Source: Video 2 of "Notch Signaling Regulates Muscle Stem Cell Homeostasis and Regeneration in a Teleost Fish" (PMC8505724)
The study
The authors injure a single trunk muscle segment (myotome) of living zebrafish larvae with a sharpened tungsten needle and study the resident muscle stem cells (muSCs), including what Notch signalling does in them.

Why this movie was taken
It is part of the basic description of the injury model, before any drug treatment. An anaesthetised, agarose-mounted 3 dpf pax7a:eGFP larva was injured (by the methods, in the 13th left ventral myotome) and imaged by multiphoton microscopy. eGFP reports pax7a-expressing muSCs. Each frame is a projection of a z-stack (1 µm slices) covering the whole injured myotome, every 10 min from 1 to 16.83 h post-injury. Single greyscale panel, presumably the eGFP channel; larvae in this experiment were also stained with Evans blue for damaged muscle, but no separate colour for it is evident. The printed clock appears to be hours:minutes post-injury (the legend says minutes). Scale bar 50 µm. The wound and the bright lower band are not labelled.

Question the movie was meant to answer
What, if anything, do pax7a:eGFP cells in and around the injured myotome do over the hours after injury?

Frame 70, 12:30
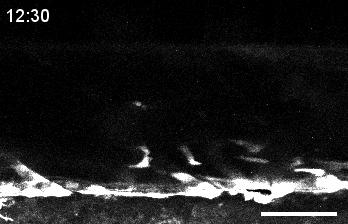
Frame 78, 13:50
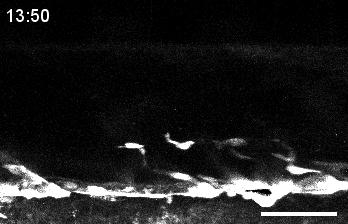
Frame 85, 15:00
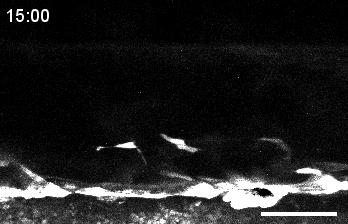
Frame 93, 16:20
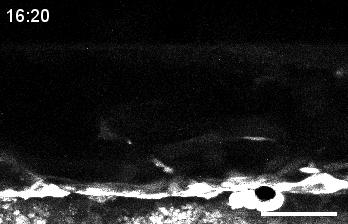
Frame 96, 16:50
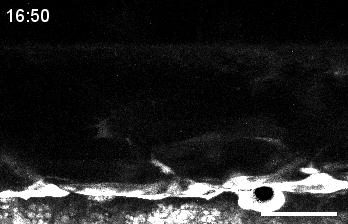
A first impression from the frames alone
Several cells stop at one level and trace the rim of a dark, dome-shaped territory. Seen: the hooked cell, compact cell, arched cell and limbed cell lie at nearly the same distance from the band at 13:40-15:20 and turn along the myotome. The last curves downward at its end, and at 16:50 a faint arc outlines a dark dome between this level and the band. Inference: the cells may be skirting a physical object such as a surviving or dying fibre, an emptied basement-membrane sleeve or the lesion rim, so that migration is a turn along a surface rather than homing to a point. The wound is not marked.

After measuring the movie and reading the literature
Two repair cells seem to merge into muscle
In one living fish larva with injured muscle, two of four glowing stem cells that had lined up along the muscle vanished between consecutive images just as a faint glow filled a long strip of muscle beside them, as expected if they had merged with muscle fibres.

What cannot be tested comes first: this is one channel, flattened in depth, in one animal, with no fibre label. Fusion is therefore inferred.

The first reader saw several muscle stem cells stop at one level above the ventral band and trace the rim of a dark dome. The geometry holds for all four named cells: from 13:40 to 15:20 they lie 27-32 µm from a fixed line in the band, mostly along the body axis, and a faint arc joins this level by 16:50. The dome is not a dark object, because its interior is brighter than muscle farther dorsal.

The rim grows in steps. At 14:30 the right-hand cell is gone within one interval, and a patch 35-45 µm away doubles and stays lit. At 16:20 the compact cell is gone too and a more dorsal strip steps up. A census of frames 10-96 finds these to be the only two abrupt losses of large cells. A blind tile test ranks the 16:20 step as the strongest of 84 frames but misses the 14:30 step, whose strip is largely hidden by bright cells. Of the other two cells, one fades gradually and one persists. About half of the lost signal is recovered.

The best reading is that two of four cells fused with fibres, their eGFP spreading and diluting. The first guess, cells following a physical surface such as a surviving fibre, is partly supported; an empty sleeve or lesion rim is not needed but is not excluded as a guide. Lysis into an injured fibre is the main remaining rival, especially for the second event, which is followed for only four frames.

This kind of event is known. Pipalia and colleagues filmed GFP filling a large neighbouring fibre within 10 minutes, in pax7a/pax7b dual-labelled cells at 25 h or later, and called fusion of pax7a:GFP+ cells with existing fibres very rare. An earlier study of small injuries at 4 dpf found no GFP+ fibres. New here are only the earlier time and the small-injury setting, twice in one larva, with pax7b status unknown.

The source paper reports part of this: Figure 3 shows cells at 24 hours aligned with myofibres, in a row that bends like the arc. Figures 4-6 score number, BrdU and Myogenin, not fusion. Figure 2A's printed 16:50 panel differs from the movie's last frame and cannot confirm the arc.

Decisive test: a fibre-membrane reporter with pax7a and pax7b colours, unsaturated 3D stacks every 2 minutes, in several larvae.

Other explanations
1. Cells skirt a passive object (lesion rim, dead fibre, emptied sleeve), as first written (about 12% as the main account). For: common level within 5 µm, turns along the body axis. Against: interior not dark relative to muscle; rim signal steps up as cells vanish. Crawling along a living fibre before fusing remains plausible and is untested.

2. Lysis of a cell with eGFP taken up by an injured fibre or trapped in a sleeve (about 10%). For: injured tissue; PMC4920144 reports released reporter entering injured fibres after drug ablation; part of the signal is lost. Against: no fragments seen; event 1 signal rises from 14.6 to 20.5 over the next 140 min. For event 2 only 4 frames follow, so lysis is less well excluded.

3. A cell leaving the imaged depth while a faint fibre comes into view, or refocusing (about 6%). For: projection only, and event 1 is missed by the tile census. Against: two coincidences, steady drift and control muscle.

4. The fibre expressing eGFP itself (small for the steps). May add to the slow rise between them, but would not double a box in one frame.

5. A common level produced partly by projection: cannot be excluded for the separate cells.

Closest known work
PMC4920144 (opened): nearest. Same: 10-min time-lapse of marked precursors fusing in wounded larval muscle, GFP at once filling a large, previously unlabelled fibre and weakening; a precursor migrating along a nascent fibre before fusing. Differs: pax7a/pax7b dual-labelled cells, epaxial wounds, 25.5-39.5 h; fusion of pax7a:GFP+ cells to pre-existing fibres 'very rarely observed (data not shown)'.

PMC4548158 (opened): pax7a:eGFP larvae, small tungsten injury. Same: cells elongate in the orientation of existing fibres at 9-14 hpi; clusters 'may indicate fusion'. Differs: injury at 4 dpf, no GFP+/F-actin+ fibres found by fixed staining.

PMC10508982 (opened): migration phases after injury and myonuclei per GFP+ fibre at 48 hpi; no live fusion step in the passages read.

PMC8505724 Figure 3 (opened): alignment with myofibres.

What is left as new: only the setting and time, that is, two probable fusions of pax7a:eGFP cells at 14.5 and 16.3 h after a small injury at 3 dpf, in one animal. pax7b status is unknown, so these could be the dual-labelled cells already known to fuse.

PMC12608090, PMC7599067, PMC12755067: search openings only.

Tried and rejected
Drift, refocus or global brightness step: rejected.
Dark dome as a dark object: rejected.
Glare of the compact cell as the cause of event 1's remote patch: rejected, it persists after that cell is gone.
Blind tile census: supports event 2 as the strongest of 84 frames; does not detect event 1; three other frames pass weakly with scattered tiles.
Loss census: 10 hits, 2 of them large cells; it is blind to slow fading such as the limbed cell's.
Closed mass balance: not achieved (46% and 63%).
Confirmation from the printed 16:50 panel: failed.
Video_1: cannot test it.
Step masks were chosen from the steps, and fixed boxes were placed after seeing the maps, so their z values are descriptive.

